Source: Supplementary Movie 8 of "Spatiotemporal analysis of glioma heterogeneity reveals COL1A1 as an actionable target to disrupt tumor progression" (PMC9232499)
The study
The authors examine how glioma cells are arranged and how they move, in the tumor core and at the border with normal brain, using tissue sections, living brain slices and imaging in live mice.

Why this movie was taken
It is one of a set (Movies 5 to 9) of the tumor border in slice cultures. GFP-positive NPA mouse glioma cells (NRAS-G12V, with p53 and Atrx knocked down; green) were implanted into the striatum of mice whose own cells carry a membrane-bound tdTomato, so normal brain parenchyma appears red. Brains were removed 19 days later, cut into 300 µm slices, kept alive in culture and filmed on a laser scanning confocal microscope in one plane, one image every 10 min for 186 cycles (about 31 h). Single panel, with no printed clock or scale bar; the scale is not given.

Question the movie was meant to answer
How do glioma cells move at the border with normal brain, in what directions and how fast, and does this differ between zones of the field?

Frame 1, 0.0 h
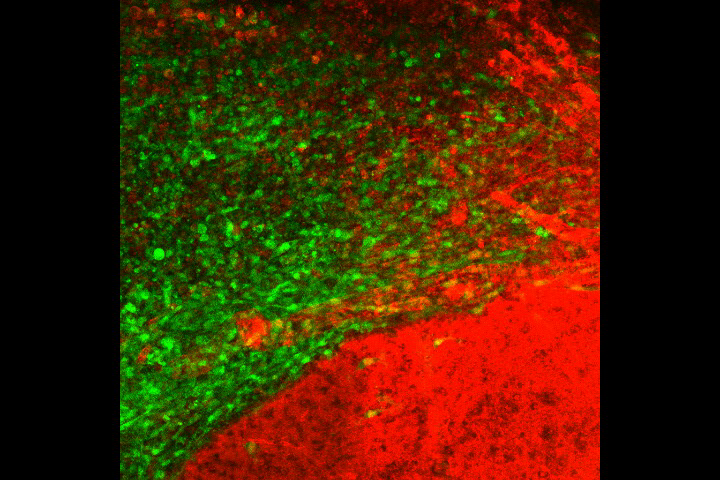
Two tissues meet here. NPA glioma cells carrying GFP form a dense mass, and the host striatum carries membrane tdTomato, so tightly packed axons, dendrites and glial processes shine almost continuously, while the small dark holes are probably neuronal and glial cell bodies, which hold little membrane for their volume. Glioma cells known from other work invade by extending a leading process and pulling the nucleus after it, singly or in streams, often along vessels or white matter. This recording asks which of these modes operate here, in which directions and at what speed in each zone.

At the start, 19 days after implantation, the tumor has replaced the parenchyma up to a mostly sharp front. Along that front its cells are elongated and packed parallel to the boundary, suggesting sliding along the brain edge rather than entering it head-on, though one frame cannot show motion. Deeper cells are rounder and less uniformly oriented. Host cells and strands persist inside the tumor, probably vessels, immune cells and trapped tissue, and mix most with glioma cells toward the far end of the border. A few isolated GFP-positive cells already sit within the parenchyma; one has a tapered process, as expected of a single invading cell.

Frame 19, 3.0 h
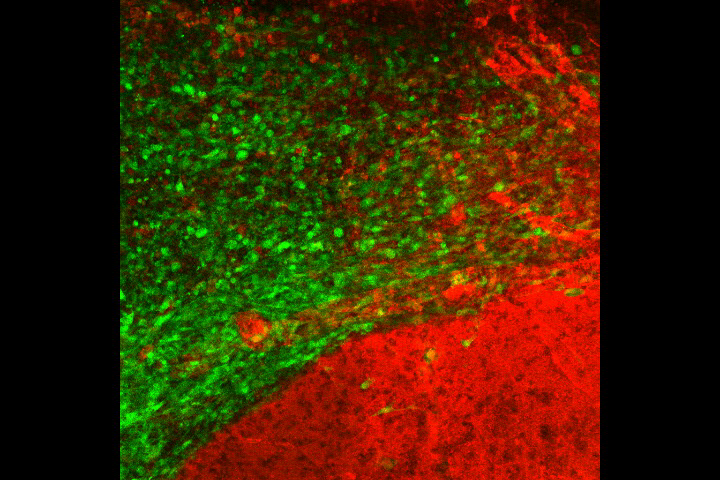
Individual glioma cells are invading the parenchyma while the tumor edge itself stays put: the front keeps its position relative to the large host-cell cluster embedded behind it, probably a vessel. The movement looks saltatory. One isolated cell barely moves its body for about 1.5 h while it extends a process along the tissue ahead. Its body then follows within about an hour, covering roughly two of its own lengths, and by 3 h it lies over a linear host structure, probably a vessel. This fits actomyosin-driven translocation behind a leading process, though the cytoskeleton is not labelled. A neighbour does the reverse, advancing early and then stalling, and a deeper cell creeps forward behind a long, thin process.

One invasion is caught from its start: a cell leaves the densely aligned edge between about 0.5 and 1.3 h and moves inward until about 2 h. Directions vary: some cells move roughly parallel to the front, others deeper, and one turns partway.

Within the mass, cells change shape and position without a clear shared heading. Brief bright, round cells could be dividing, dying or crossing the focal plane.

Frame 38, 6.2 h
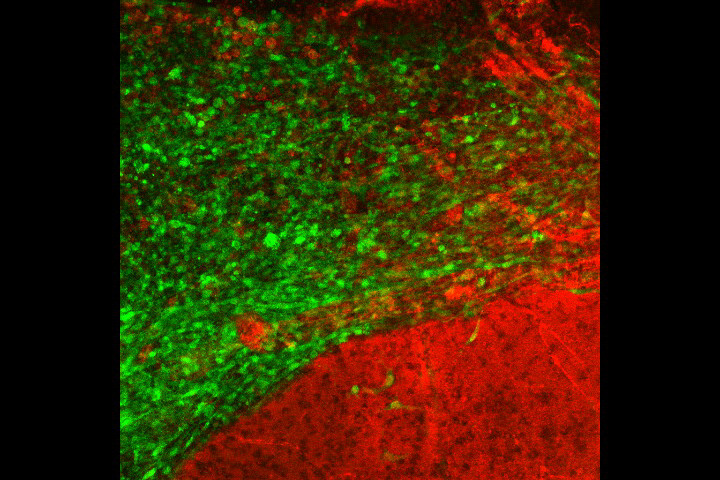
Invasion past the edge remains the work of individual cells that explore and change course. The front has not advanced, yet the cell that had stopped over the probable vessel leaves it between 3 and about 4.5 h, at close to one body length an hour. It runs inward, turns roughly parallel to the front, then slows, covering about two of its own lengths overall. By 6.2 h its body is curved, with a process reaching toward a neighbour, the cell that left the edge at about 1 h. That neighbour wanders toward the border and back, while the deeper cell with the long process creeps forward only slightly. Another, close to the border, stretches between a process pointing back at the tumor and one pointing inward, without moving inward. Extending a process therefore does not guarantee translocation.

Behind the front, elongated glioma cells keep their orientation: alignment with the edge is strongest beside it and falls with depth, with little change over this interval. Deeper in, headings remain mixed: one bipolar cell spans the local grain until about 4 h. A large, bright, rounded body persists from about 4.3 h without visibly dividing; it may be a clump or an enlarged cell.

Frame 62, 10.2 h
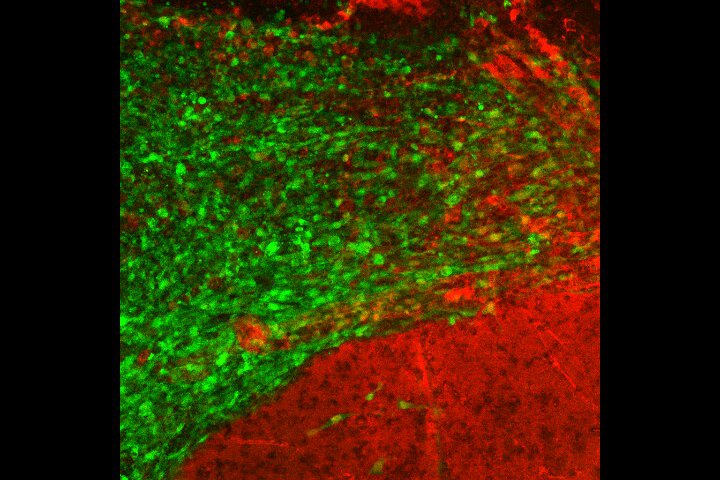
Invading glioma cells can reverse, so crossing the border does not commit them to the parenchyma. The cell stretched just outside the tumor, with its process pointing back, translocates mainly between 6.8 and 7.5 h and settles at the edge. That process probably was its leading process, which softens my earlier remark that its extension led nowhere. From about 9 h the cell at this spot, probably the same one, sends a new thin process inward.

The curved cell and its smaller neighbour touch between about 6.5 and 7.8 h, then separate. The larger one moves deeper and along the front, drawn out with a process ahead of it, while the smaller one lags and then turns back along the front. Contact may have redirected them. Another cell advances only slightly, keeping its process across a linear host structure, probably a vessel. Along that structure a faint GFP-positive strand reaches further outward from about 8 h, so glioma processes or thin cells probably also run along it.

The tumor front still holds. Behind it, border cells remain aligned, while more distinct GFP-positive cells appear among host strands at the far end, through infiltration or a focal shift. The bright body in the mass changes outline without dividing; small bright fragments nearby at 10.2 h could be cell death.

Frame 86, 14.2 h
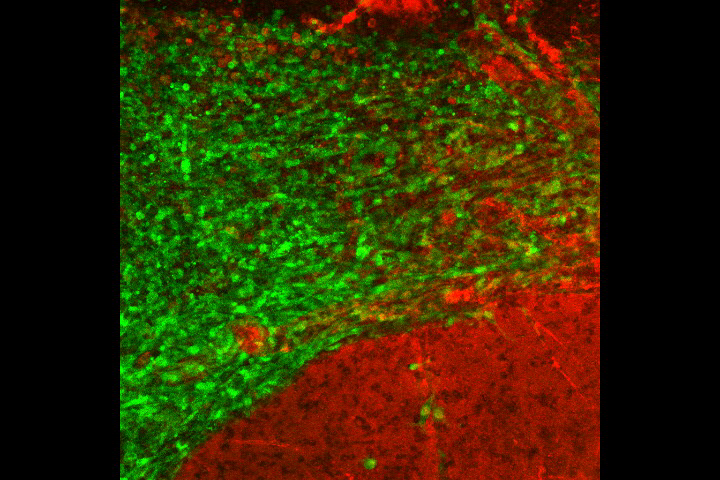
The invading glioma cells now converge on one linear host structure, probably a vessel, which suggests guidance by the perivascular space or cues from it, though the vessel's identity is unconfirmed. The cell whose process pointed toward it gets there first. A more distant cell holds still until about 10.8 h, then runs to it in roughly two hours, at about one and a half of its own lengths an hour, and stops alongside. By 14.2 h these two sit on opposite sides. A third, nearer the border, creeps in steadily and touches it with a process. These arrivals have not clearly tracked along the structure yet, so it may simply be where they pause.

A second linear host structure, near the mixed end of the border, behaves more like a track: GFP appears along it from about 12.2 h, starting at its border end and reaching inward, probably a slender glioma cell or process.

The deepest cell is the exception: it approaches until about 12.2 h, then reverses and ends rounded, through process retraction, early mitosis or a focal shift.

The front still holds, while a border cell's thin inward process lengthens. Within the mass, a bright body stays in place while a long process above it, seen from 11.5 h, lies across the local grain. The other bright body elongates without dividing.

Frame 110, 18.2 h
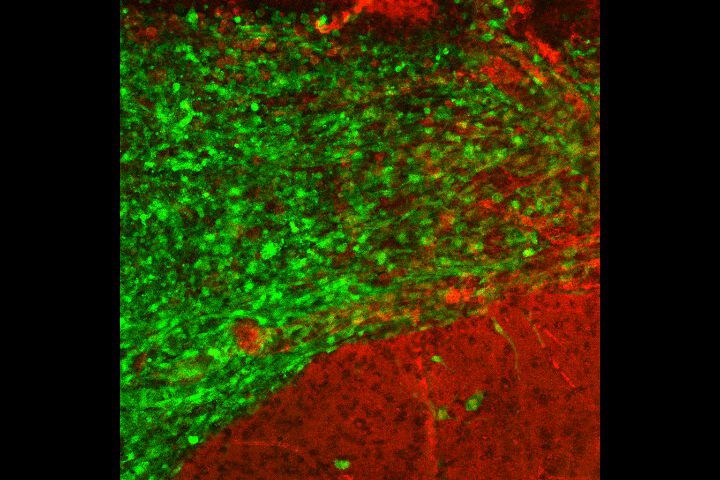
The probable vessel does not hold every glioma cell that meets it, which weakens my guidance idea: they probe it, and some cross. The cell nearest the border passes to its far side by about 15.5 h and then barely advances. Of the two that had settled on opposite sides, the larger near-side cell backs away until about 16.2 h, then crosses the vessel in about 40 min, sliding past the far-side cell, whose process it overlaps. The far-side cell keeps its place beside the vessel while the larger one moves off by 18.2 h. It probably passes above or below the other, since it blurs as it leaves.

A new invasion is starting. The border cell suspected earlier lengthens its process to several body lengths, and its body begins leaving the edge only after 16.8 h, supporting process first, body second. Along the second linear structure, GFP creeps further inward, so another glioma cell or process probably follows that track. The deepest cell, still undivided, creeps roughly parallel to the border, then stalls after about 16.8 h, so early mitosis looks unlikely.

The front holds. Within the mass, one bright cell loses its GFP within 10 min at about 15.8 h while its neighbours stay bright, which suggests lysis. Others become branched or lobed with little net travel, through remodelling, clumping or focal shift.

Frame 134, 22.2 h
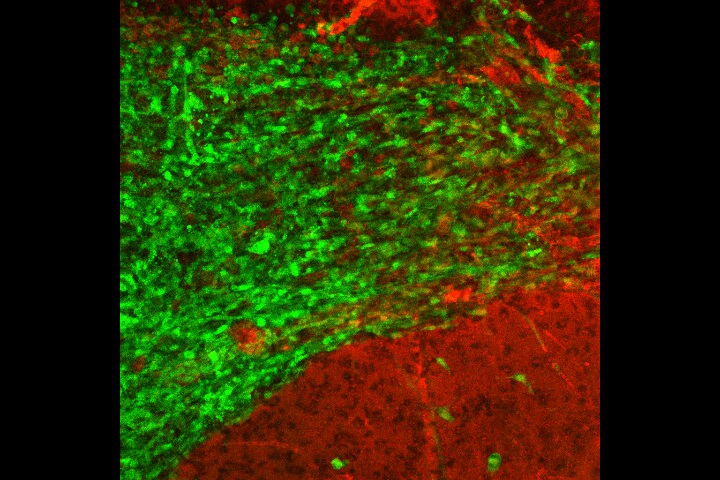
The border cell completes its invasion process first, body second. Its body leaves the edge and travels fastest between 18.2 and about 20.2 h, then almost stops where the tip of its long process lay at 18.2 h. The process shortens as the body catches up, consistent with a stable forward anchor and actomyosin contraction, neither labelled here. By 22.2 h the cell has short processes on opposite sides, so it may be sampling a new heading.

The cell that left the vessel first veers slightly back toward the border, then from about 19.5 h heads deeper, ending rounded. Its path runs alongside the vessel but at a distance, so contact guidance is not needed for directed travel. Other glioma material does hug linear structures: a slender GFP-positive body lies along this vessel from about 19.5 h, and on the second structure a compact body emerges beyond the earlier GFP from about 21.5 h. The vessel-side cell, its neighbour nearer the border and the deepest cell barely move, so motile and paused cells share the same parenchyma.

The front holds. In the mass, a branched cell extends across the grain after 20.8 h. By 22.2 h two long parallel strands lie there, where an across-grain process lay from 11.5 h, perhaps along an unseen vessel. Many mid-mass cells now look more elongated parallel to the border, through streaming or a focal shift.

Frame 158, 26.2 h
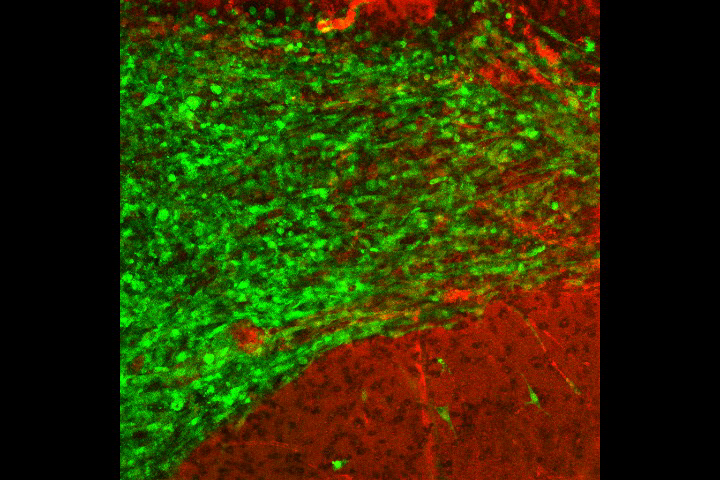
The invading glioma cells keep alternating pauses and runs, and can resume deep inside the parenchyma. The cell that crossed the border last stays almost in place until about 24.8 h, then runs deeper by one or two body lengths, fastest before 25.5 h. It now has a process ahead and one behind, so its sampling has probably ended in a new polarity. The rounded cell that had left the vessel slides deeper and exits the field by about 23.5 h, so rounding did not mean stopping.

Linear host structures carry some cells. The compact body on the second structure moves outward along it until about 25 h, then stops, which fits perivascular invasion, though the structure is unlabelled. The slender body on the first vessel slips outward along it between 22.2 and 23.2 h and is lost from view. The deepest remaining cell and the vessel-side cell hold position, the latter extending a process deeper. Near the border, their neighbour shrinks into small bright pieces by 26.2 h, through death or loss of focus.

The front still holds; one cell in the aligned stretch pokes into the parenchyma from about 22.8 h without leaving. Within the mass, the parallel strands disappear by about 24 h. The large bright body rounds up, then loses its GFP within 10 min just after 26 h while its neighbours stay bright, so lysis is likelier than a focal shift.

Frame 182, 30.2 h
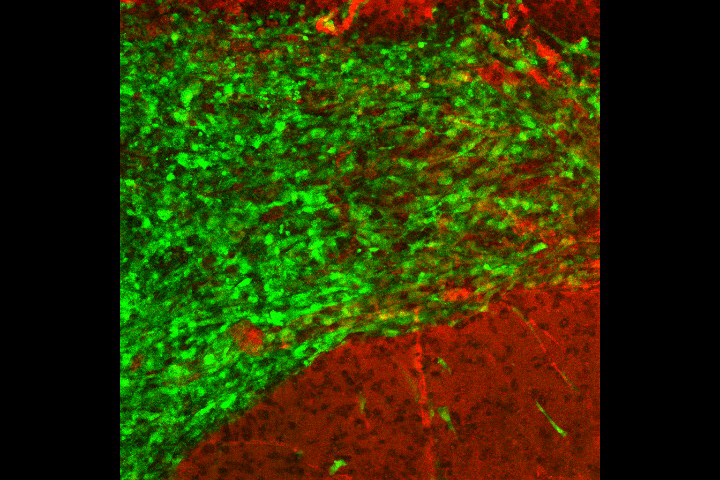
Glioma invasion at this border ends as it began: a few motile cells travel alone while the collective boundary stays put. The last cell to cross keeps heading deeper, moving about one body length, mostly before 28.2 h, then barely advancing. It loses its broad body and short side process by about 27.5 h and lies along its line of travel, which supports the new polarity. It then stretches, shortens to little more than half that length near 29 h as its rear draws in, and by 30.2 h has stretched into a slender spindle again. The late stretching comes mostly from the rear, while the leading end hardly moves, so a change of shape alone does not carry the cell forward.

The vessel-side cell and the deepest cell remodel with little net travel. The neighbour nearer the border persists as a small elongated body, so partial loss of focus now seems likelier than the death I suggested. The GFP-positive body on the second linear structure stays where its run ended, as expected of a paused cell.

Behind the front, many cells remain elongated parallel to the border. Within the mass, a cluster of small bright bodies appears by 28.2 h and persists, probably a fragmented dying cell.

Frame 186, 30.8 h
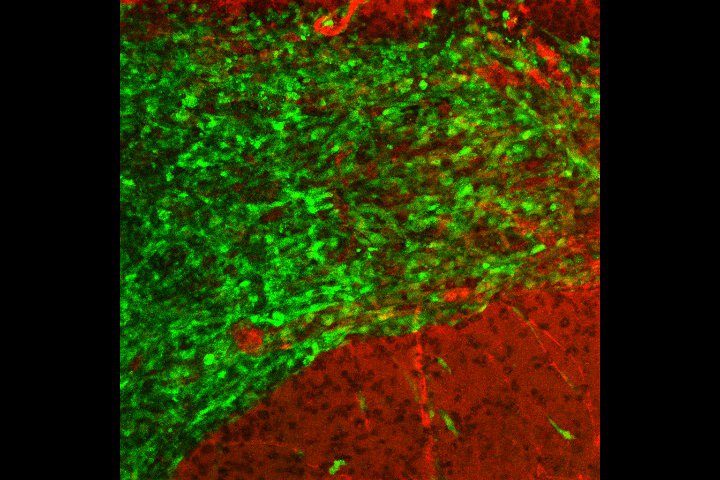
The last cell to cross is still travelling deeper, and now it is mainly the rear that catches up: its trailing end draws in gradually while the leading end advances much less, so the slender spindle becomes shorter and thicker toward the front. This fits rear retraction, probably by actomyosin contraction, and shows the spindle was one phase of a stepwise cycle rather than a lasting adaptation to tight neuropil. The vessel-side cell narrows into a spindle pointing deeper, perhaps polarizing for another run, while the deepest cell holds position.

The front does not advance. Just behind it, next to the host-cell cluster, one glioma cell stays compact and round without dividing, so early mitosis and death both remain possible; a neighbour gathers into a rounder body while keeping a process along the aligned cells. The weaker GFP within the mass fluctuates between frames, so it is not evidence of cell loss.

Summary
This border combines two behaviours: a collective tumor edge that stays put, and single NPA glioma cells that travel through host parenchyma. From 0 to 30.8 h the front keeps its place relative to the embedded host-cell cluster. Glioma cells along it lie elongated and parallel to the edge throughout, and this alignment falls with depth.

Beyond the front, a few cells alternate pauses with runs. One leaves the edge between 0.5 and 1.3 h; another returns to it between 6.8 and 7.5 h. One cell reaches a probable vessel by 3 h, wanders off, runs back to it after 10.8 h, crosses it in about 40 min near 16.5 h and leaves the field by 23.5 h. The clearest invasion starts when a border cell, probably the one that had returned, extends a long process. Its body follows from 16.8 to about 20.2 h, pauses, runs deeper after 24.8 h, then stretches and shortens as its rear draws in. Other GFP-positive bodies move along two linear host structures, between 12.2 and 25 h on one of them. Actomyosin contraction probably drives the bodies forward, but it was not labelled. Two bright cells in the mass lose their GFP within 10 min, probably by lysis. No division was convincingly seen.

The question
The movie answers largely in relative terms. In the parenchyma, glioma cells move singly and in varied directions: inward, parallel to the front, and back. Runs reach about one to one and a half cell lengths an hour, between pauses lasting hours, and three cells stop for good between about 13 and 17 h, which slice ageing could contribute to. Nearest the edge, about 85% of the traceable moving cells travel parallel to it, in both directions, at roughly a quarter of a cell length an hour. Such two-way movement of aligned cells is what this field calls a stream (PMC7244185). Toward the mixed end more of them head that way. Deepest in the mass only about 60% move parallel to the border, so headings are more mixed. The zones therefore differ in direction and organization, and the parenchyma holds the fastest cells. Without a scale, absolute speeds are unknown; in the crowded mass fast cells may be lost, and elongated shape may exaggerate parallel motion.

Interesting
1. Cells leave both stretches of the border: one from the densely aligned stretch at about 1 h, one from near the mixed end after 16.8 h. Parallel alignment therefore does not prevent escape, though exits are too few to compare rates, and another border slice of the set (Movie 9) has a diffuse edge. Mapping exits against alignment in many volumetric slices, then disrupting alignment, would test it.

2. The last invader's body stopped near where its process tip had been at 18.2 h. The tip may anchor and set the stopping point. I am confident of the sequence, less so of anchoring. Laser-cutting the process, imaging labelled adhesions and myosin, or inhibiting myosin II would test it.

3. Glioma cells used linear host structures in different ways: one crossed a probable vessel and left, others stopped beside it, and slender bodies moved along it and along a second structure. In other brain slices, human glioma cells also migrate preferentially along vessels, yet 44% invade without close contact with them (PMC6818150). I am confident of the movement along the second structure, less so that either is a vessel or that the crossing cell went through rather than over it. Endothelial labelling and three-dimensional imaging would help.

